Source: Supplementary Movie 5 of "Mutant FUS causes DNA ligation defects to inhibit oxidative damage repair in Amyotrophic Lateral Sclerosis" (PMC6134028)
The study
The authors deplete or mutate FUS, an RNA/DNA-binding protein altered in some ALS patients, in human cell lines and patient-derived cells, and test how oxidative DNA damage is repaired.

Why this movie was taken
It is the FUS-knockdown half of a pair; Supplementary Movie 4 is the matching film without FUS shRNA. Living HEK293 cells were co-transfected with GFP-XRCC1 and FUS shRNA, and 48 h later a low-intensity 365 nm laser was used to make a track of mainly oxidative DNA damage. Green is GFP-XRCC1; XRCC1 is a repair protein that partners DNA ligase III in sealing single-strand breaks. Single panel, one colour. The legend gives one image every 15 s for 5 min, but the file holds more distinct frames than that implies, so the frame interval is unsure. No clock or scale bar is visible in the frames supplied, and the moment of the laser pulse is not marked.

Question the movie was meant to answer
In FUS-depleted cells, does the distribution of GFP-XRCC1 change after laser damage, and if so where, how fast and how much?

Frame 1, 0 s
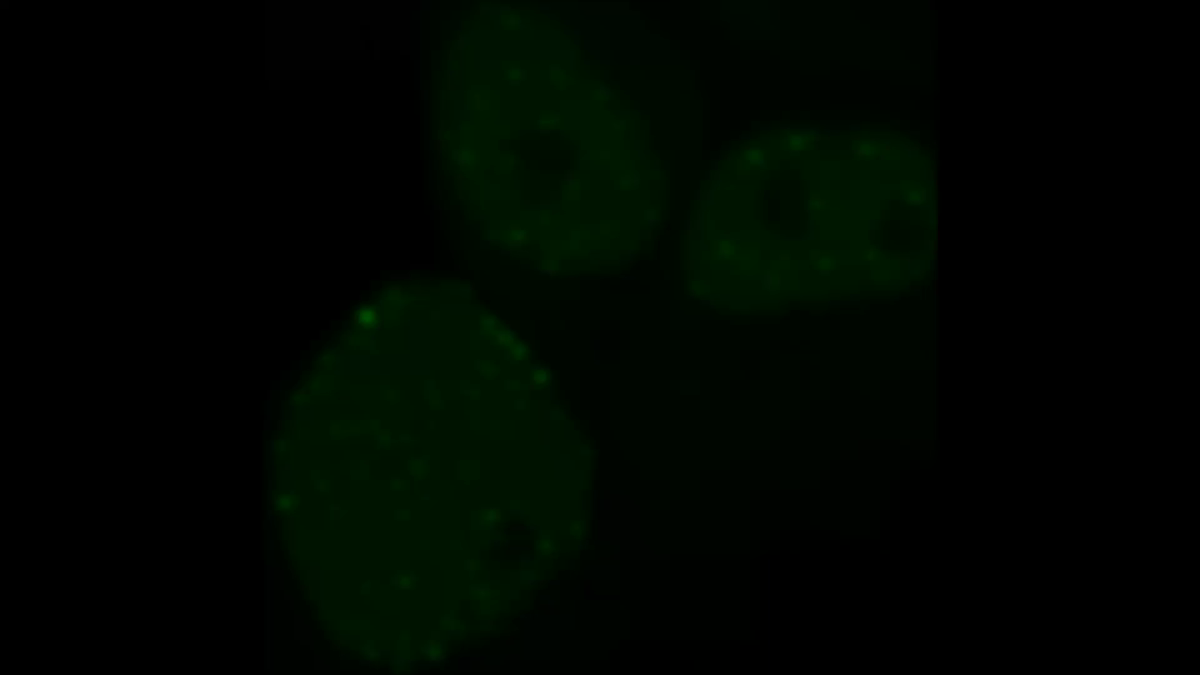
These are the nuclei of three HEK293 cells, outlined by GFP-XRCC1, a scaffold protein for single-strand break repair that is held almost entirely in the nucleus; the surrounding cytoplasm is nearly dark. From other work, PARP1 senses a DNA nick and builds poly(ADP-ribose) chains there, XRCC1 binds those chains within seconds to minutes, and it brings in partners such as DNA ligase III, which seals the break. FUS is also drawn to poly(ADP-ribose), so depleting it tests whether XRCC1 still gathers on laser-damaged chromatin. The knockdown itself cannot be seen here.

At this moment no nucleus shows a damage track. Most XRCC1 is spread through the nucleoplasm, probably as a mobile pool ready to be captured, and it is sparse in the rounded dark areas, which are most likely nucleoli. Each nucleus also holds small foci, many close to the nuclear edge, including a bright one and a short row along the rim of the largest nucleus. These may be sites of spontaneous or replication-linked repair, or clusters caused by overexpression; one frame cannot separate these. The laser pulse is unmarked, so this looks like a pre-damage state, but a track that has not yet recruited XRCC1 would look the same.

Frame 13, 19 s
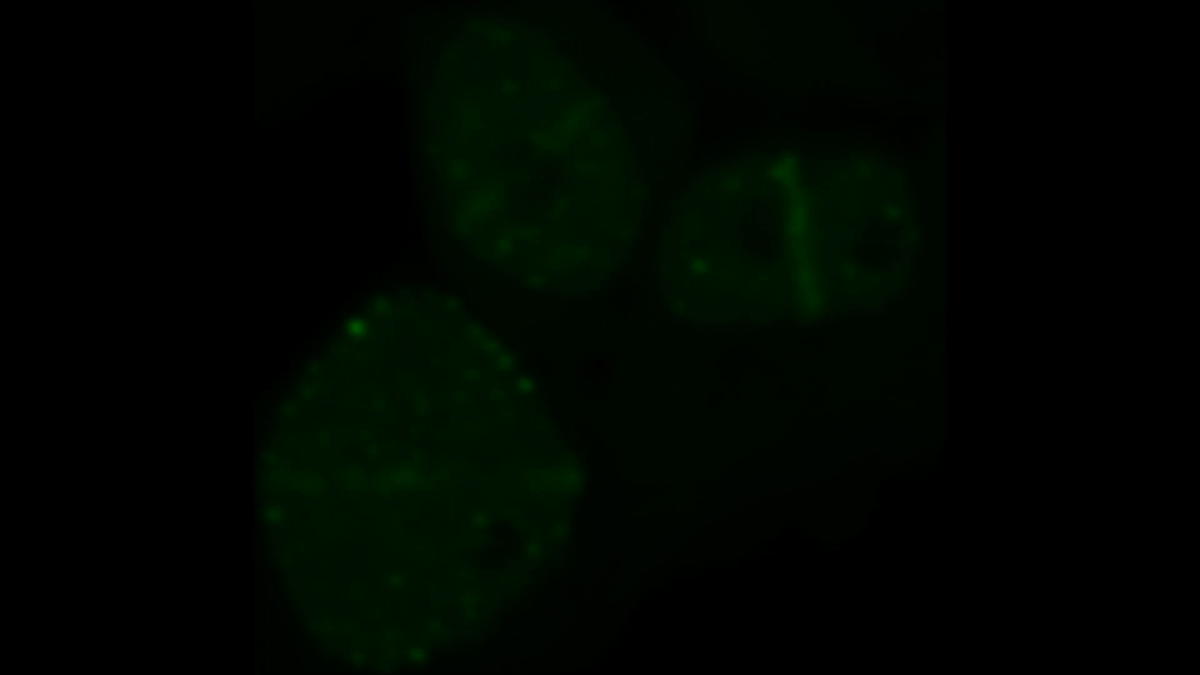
XRCC1 is now leaving its diffuse pool and collecting on laser-damaged chromatin, so depleting FUS, to whatever extent the shRNA worked, has not abolished this first step. Probably PARP1 has laid down poly(ADP-ribose) at the breaks and mobile XRCC1 is being captured there. In the nucleus with two nucleoli, a faint line appears by about 9 s and becomes a clear edge-to-edge track by 19 s, passing beside a nucleolus. The other two nuclei show only weak, patchy bands, first evident at 19 s; they may have been hit later, received less damage or recruited more slowly. The upper nucleus's band is interrupted around its nucleolus, where XRCC1 was already sparse.

The nucleoplasm dims as the first track forms, but the upper nucleus also dims before its band appears, so bleaching or focus may contribute alongside capture. Most bright rim foci persist, so they predate this damage. Whether recruitment is weakened needs the control movie.

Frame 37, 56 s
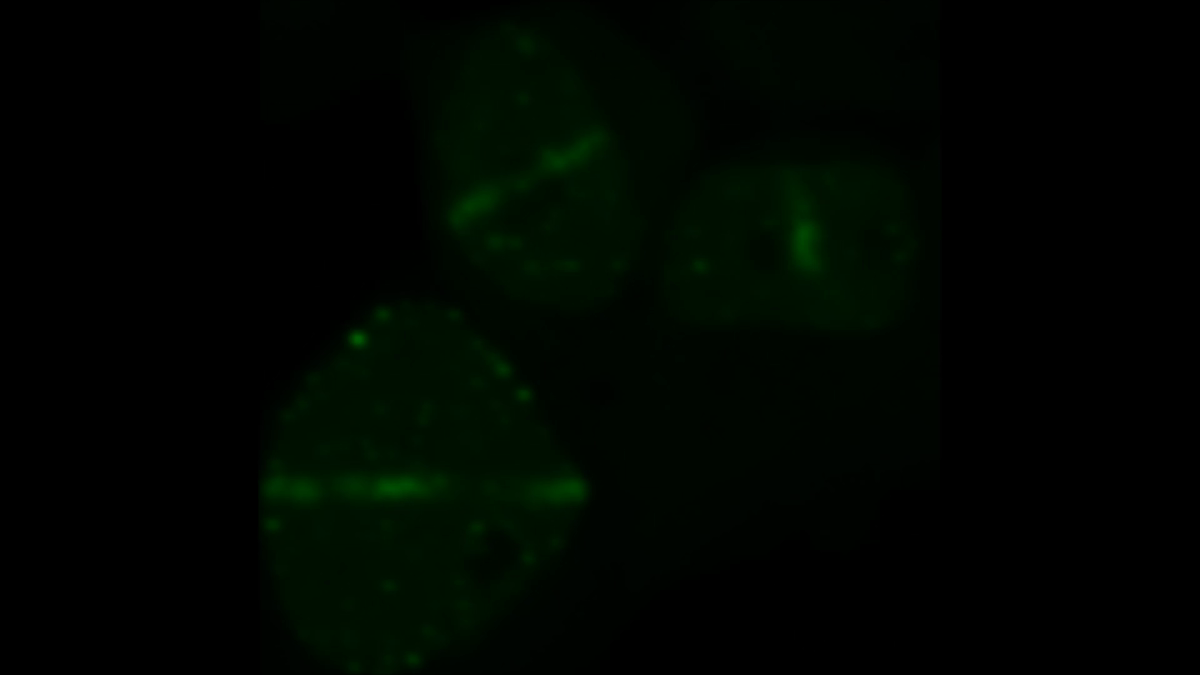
XRCC1 keeps accumulating on damaged chromatin in the largest and upper nuclei, whose faint bands become strong edge-to-edge tracks. The track signal climbs steadily through 56 s without levelling off, rising about 60% in the largest nucleus between 38 and 56 s. Their weakness at 19 s was therefore an early stage of recruitment, slow or later started, rather than a failure to respond. Both nucleoplasms dim as the tracks brighten, while total signal per nuclear area does not fall; this fits capture of the mobile pool better than bleaching. XRCC1 loads unevenly along each line, leaving a weak stretch in the largest nucleus, probably because chromatin density or damage varies there. The upper nucleus also turns by about 11°, and its track turns with it.

The earliest-responding nucleus diverges: its track is brightest near 38 s, and by 56 s XRCC1 has faded at both track ends while a bright central segment remains between the nucleoli. Local release as poly(ADP-ribose) is degraded could explain this, but the nucleoplasm does not gain the lost signal and other foci fade or blur together, so part of the nucleus has more probably left focus. The largest nucleus keeps its main rim foci, so new damage has not emptied those sites.

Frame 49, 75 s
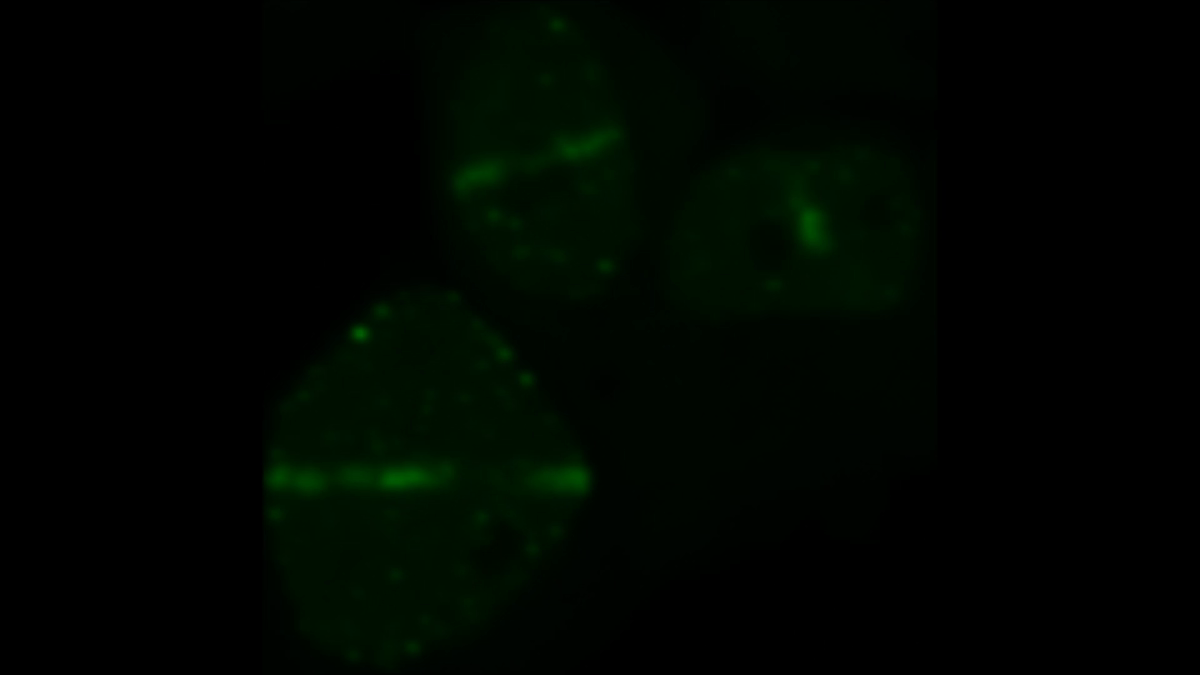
XRCC1 recruitment continues in the largest and upper nuclei, so the response has not yet reached a plateau. From 56 to 75 s the track signal rises by about 26% in the largest nucleus and about 12% in the upper one. Capture therefore still outpaces release, although the nucleoplasm dims little further. Some of the added XRCC1 may come from above or below the imaged section. The largest nucleus keeps its weak stretch and the track does not widen, so XRCC1 is not spreading evenly along the line, which suggests that it stays confined to local binding sites.

The upper nucleus turns by about 11° and the one with two nucleoli by about 6° in the opposite direction, and each track turns with its nucleus's foci or nucleoli. XRCC1 is therefore held on a structure that moves with the nucleus, as expected for damaged chromatin.

In the nucleus with two nucleoli, the remaining bright segment persists but shortens slightly. One focus disappears while another emerges elsewhere, which favours a changing optical section over repair-linked release as the reason its track ends faded. No general clearance of XRCC1 is evident yet.

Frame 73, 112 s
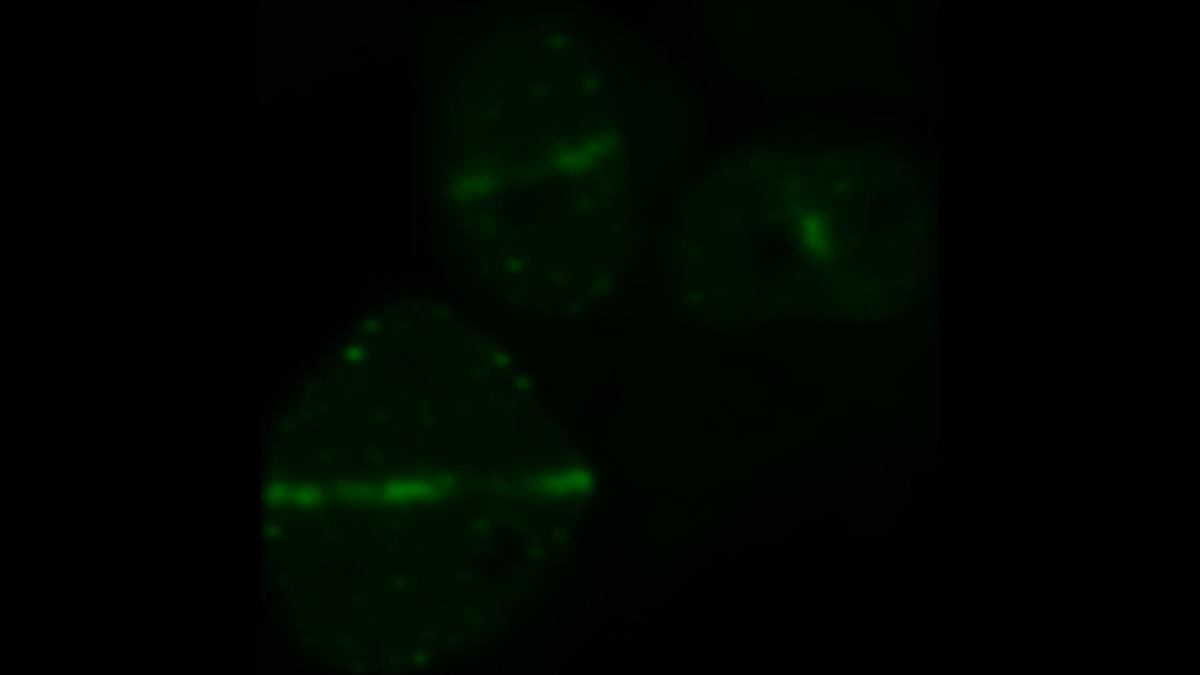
XRCC1 goes on building up on the damaged chromatin of these FUS-depleted cells, most clearly in the largest nucleus, where the track signal rises by roughly another quarter between 75 and 112 s. Its brightest rim focus dims slightly over the same time, so the image as a whole is not brightening and capture still exceeds release at the new damage. The weak stretch gains only faint specks and the track does not broaden, so XRCC1 still appears confined to local binding sites.

By 106 s the largest nucleus has turned by about 2–3°, tilting its track and rim foci together. This extends to a third nucleus the evidence that XRCC1 is anchored to a structure moving with the nucleus.

The upper nucleus rocks, turning about 7° further by 94 s and then back by about 6°. Its track gains about 10% by 103 s, then weakens at 112 s, mostly in one arm. Some foci there fade while others emerge, so a changing optical section is more likely than repair-linked release. The nucleus with two nucleoli keeps its short bright segment at a steady level while its small foci change, again suggesting a shift in focal plane.

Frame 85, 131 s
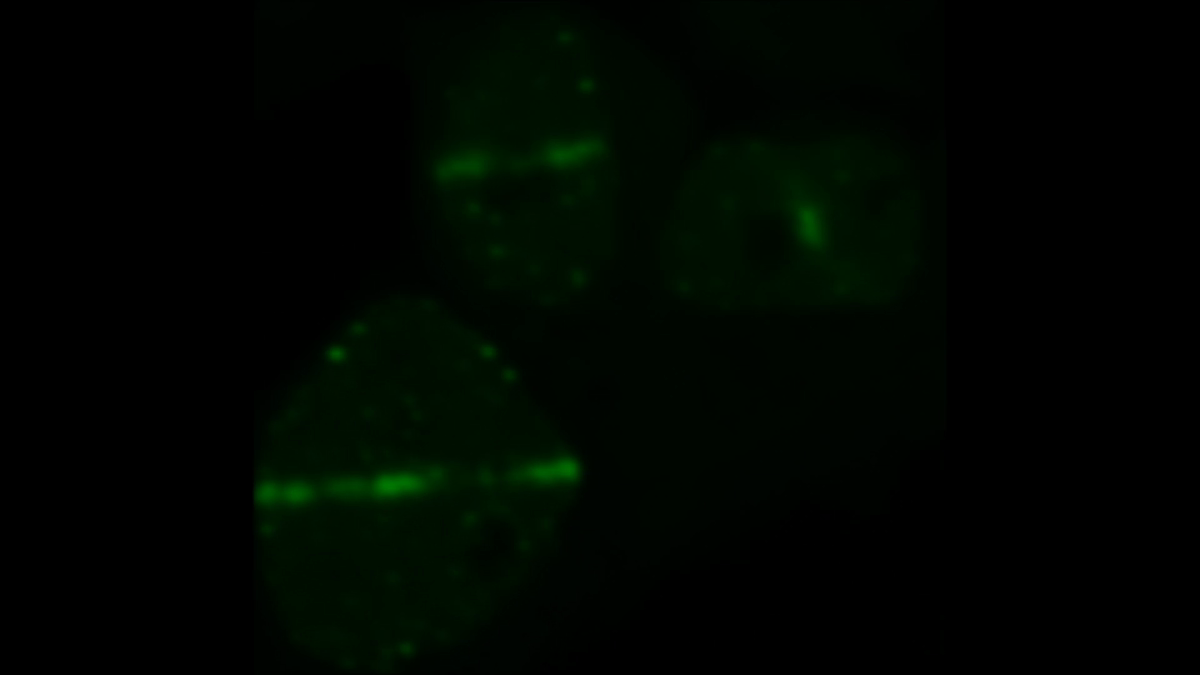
XRCC1 is still accumulating on damaged chromatin in the largest nucleus, but more slowly: its track signal rises by about 11% over these 19 s, with the same width and segment pattern. A small spot in its weak stretch also brightens and sharpens, so some binding sites there are loading late, although focus may contribute to so small a change.

The upper nucleus's track recovers from its dip at 112 s and ends somewhat above its earlier best level, so that dip was not the start of steady XRCC1 loss. This nucleus turns by about 7° while several foci fade or emerge, so tilt or focus probably explains the changing balance between the arms. The largest nucleus turns slightly the opposite way, and its rim foci again move with its track.

In the nucleus with two nucleoli, the bright segment stays at much the same level, and fainter XRCC1 signal extends beyond it. Some small foci change, probably through a focal shift.

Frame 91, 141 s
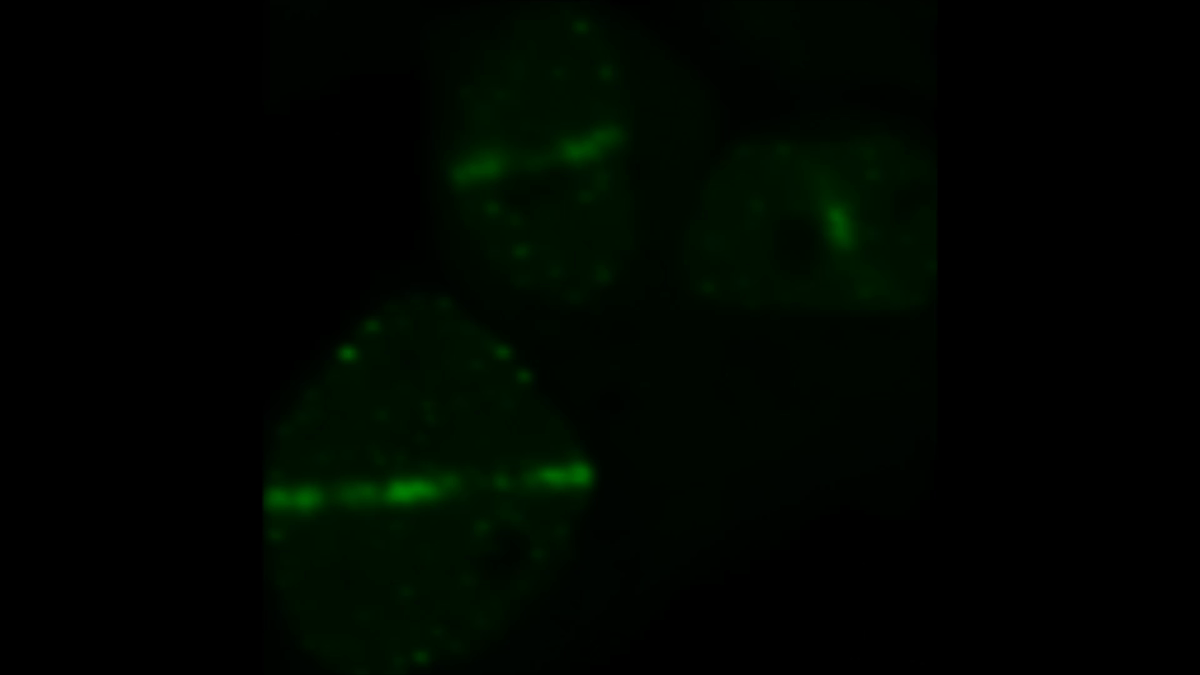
XRCC1 loading is now slowing in these FUS-depleted cells. The largest nucleus's track gains only about 5% over these 10 s, part of it from a slightly enlarged image, and the upper nucleus's track does not gain. Capture and release are therefore approaching balance, though this does not show whether the breaks are being sealed. In the largest nucleus, the track keeps its width and its sequence of strong and weak segments, the spot in the weak stretch becomes clearer, and the rim foci persist.

The nucleus with two nucleoli keeps its bright segment, with fainter XRCC1 still extending from both ends and no sign of loss.

The upper nucleus turns back by about 3–4°, reversing its previous turn, and its foci turn the same way as its track, apparently by a slightly smaller angle, so slight deformation or tilt may accompany the turn. All three nuclei also shift in a common direction, at least partly from field drift, so that movement says little about anchoring.

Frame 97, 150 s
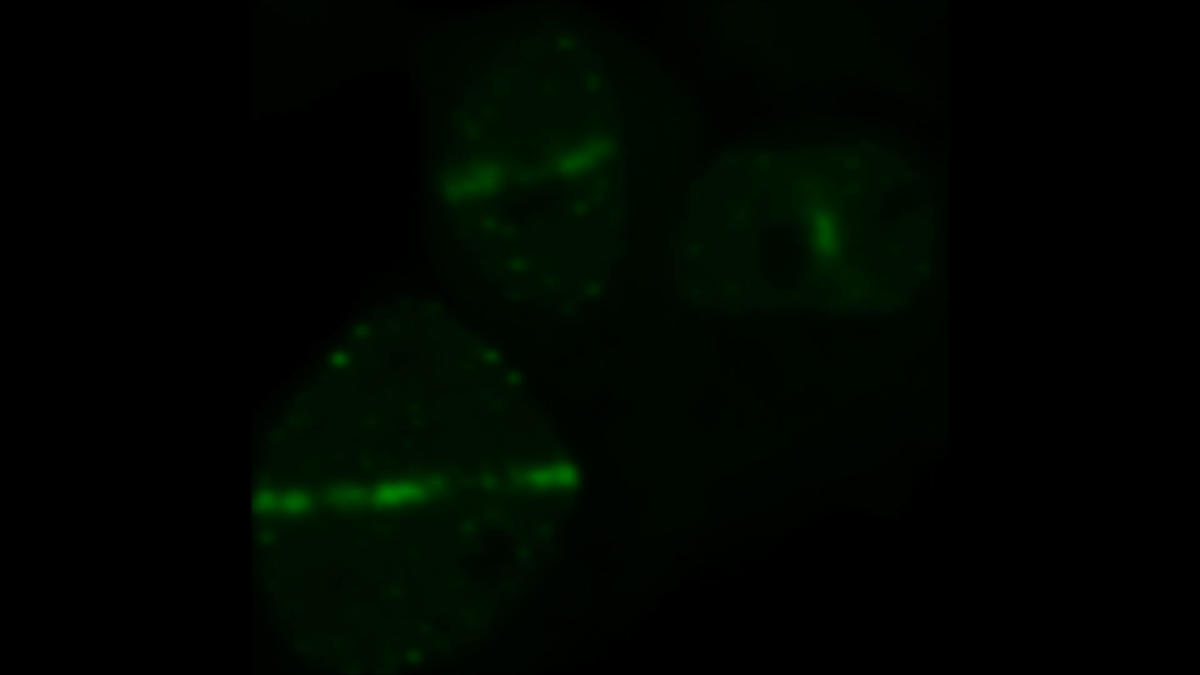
XRCC1 has now levelled off on the damaged chromatin of these FUS-depleted cells: in the largest nucleus the track signal holds within about 1% over these 9 s, the first interval without a gain. Capture and release are probably near balance. The track keeps its strong segments, its weak stretch with the single spot, and its width, and the rim foci stay distinct. The old foci and the new damage therefore still hold XRCC1 side by side, with no sign that one is draining the other.

The upper nucleus keeps both arms, although one looks slightly softer and dimmer. In the nucleus with two nucleoli, the bright segment persists with only slight dimming, while a small focus near the edge becomes clearer and others fade. Changes this small are probably due to a shifting focal plane rather than unloading of XRCC1. All three nuclei again shift in much the same direction, so most of this movement is probably field drift and adds nothing about anchoring.

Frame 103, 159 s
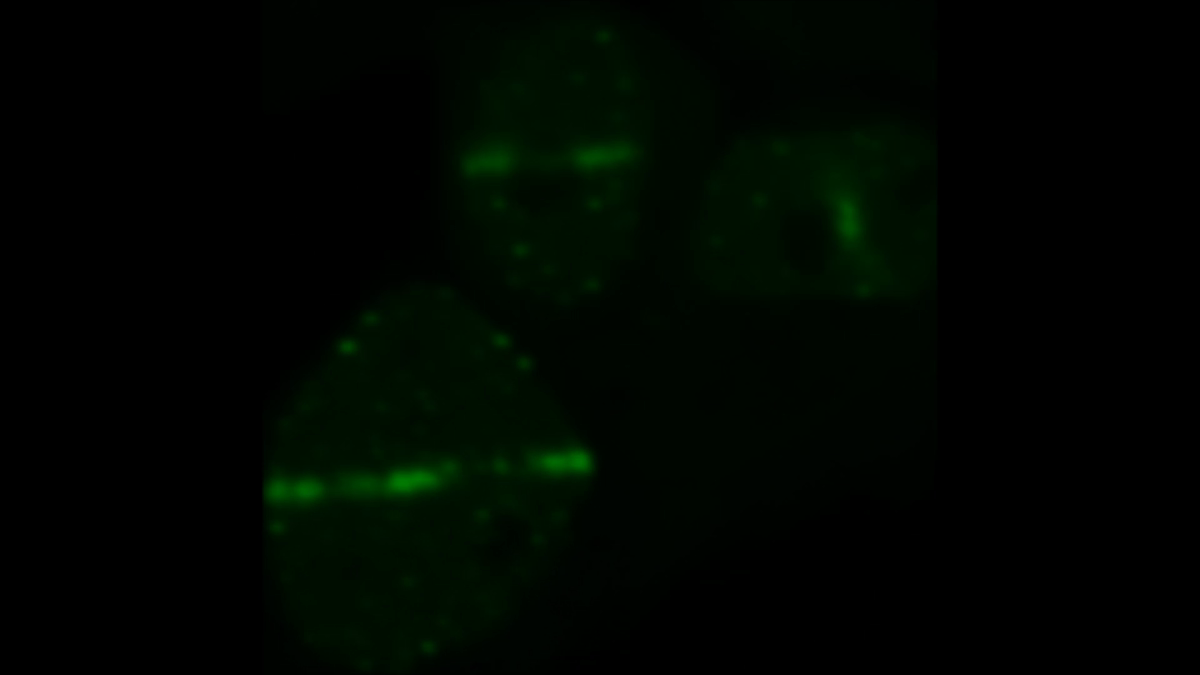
XRCC1 stays near its plateau on damaged chromatin in the largest and upper nuclei, with no clear further recruitment or release. The largest nucleus barely turns, and its track keeps the same strong segments and width, the single spot in the weak stretch, and the rim foci.

The upper nucleus turns about 10° relative to its neighbours, so this is not field drift. Its foci above and below the track turn by about the same angle as the two arms, so XRCC1 in the old foci and new damage is moving as one body with the nucleus. This strengthens the case for anchoring to chromatin. Both arms persist, while the link past the nucleolus stays weak.

The nucleus with two nucleoli shows more XRCC1 along its damage line, by roughly 15–20%, as signal beyond the bright segment toward the nuclear edge becomes clearer. One focus sharpens and another emerges at that edge at the same time, so more of the line has probably come into focus, rather than a new wave of recruitment.

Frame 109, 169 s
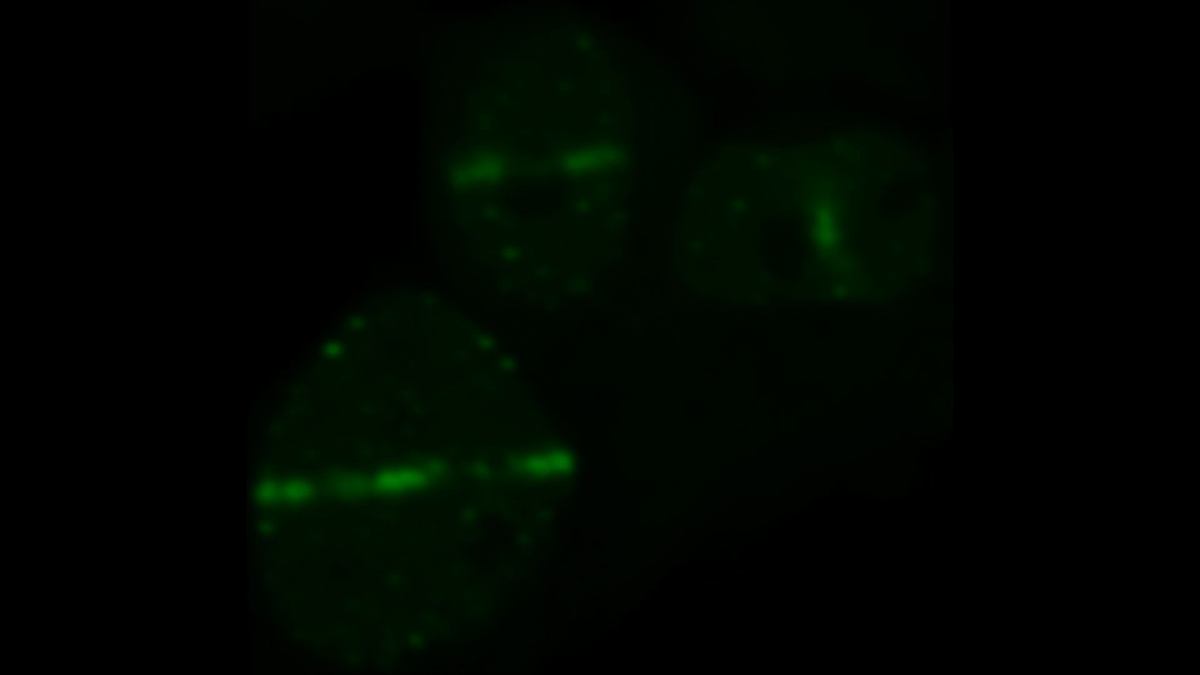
XRCC1 holds its plateau on damaged chromatin in all three FUS-depleted nuclei, with no clear recruitment or release over these 10 s. The largest nucleus does not turn, and its track keeps the same strong segments, width and single spot in the weak stretch, while the rim foci persist. Capture and release therefore probably remain balanced, although this still does not show whether breaks are being sealed.

The upper nucleus turns much less than in the previous interval, only about 3°, and its foci turn by roughly the same amount as its two arms, again fitting XRCC1 anchored to chromatin. One lower focus blurs and another emerges near the edge, probably through tilt or focus.

The nucleus with two nucleoli keeps its bright segment and the fainter signal beyond both ends. All three nuclei shift together and appear about 2% smaller, so the slightly shorter tracks reflect image scaling, not XRCC1 loss.

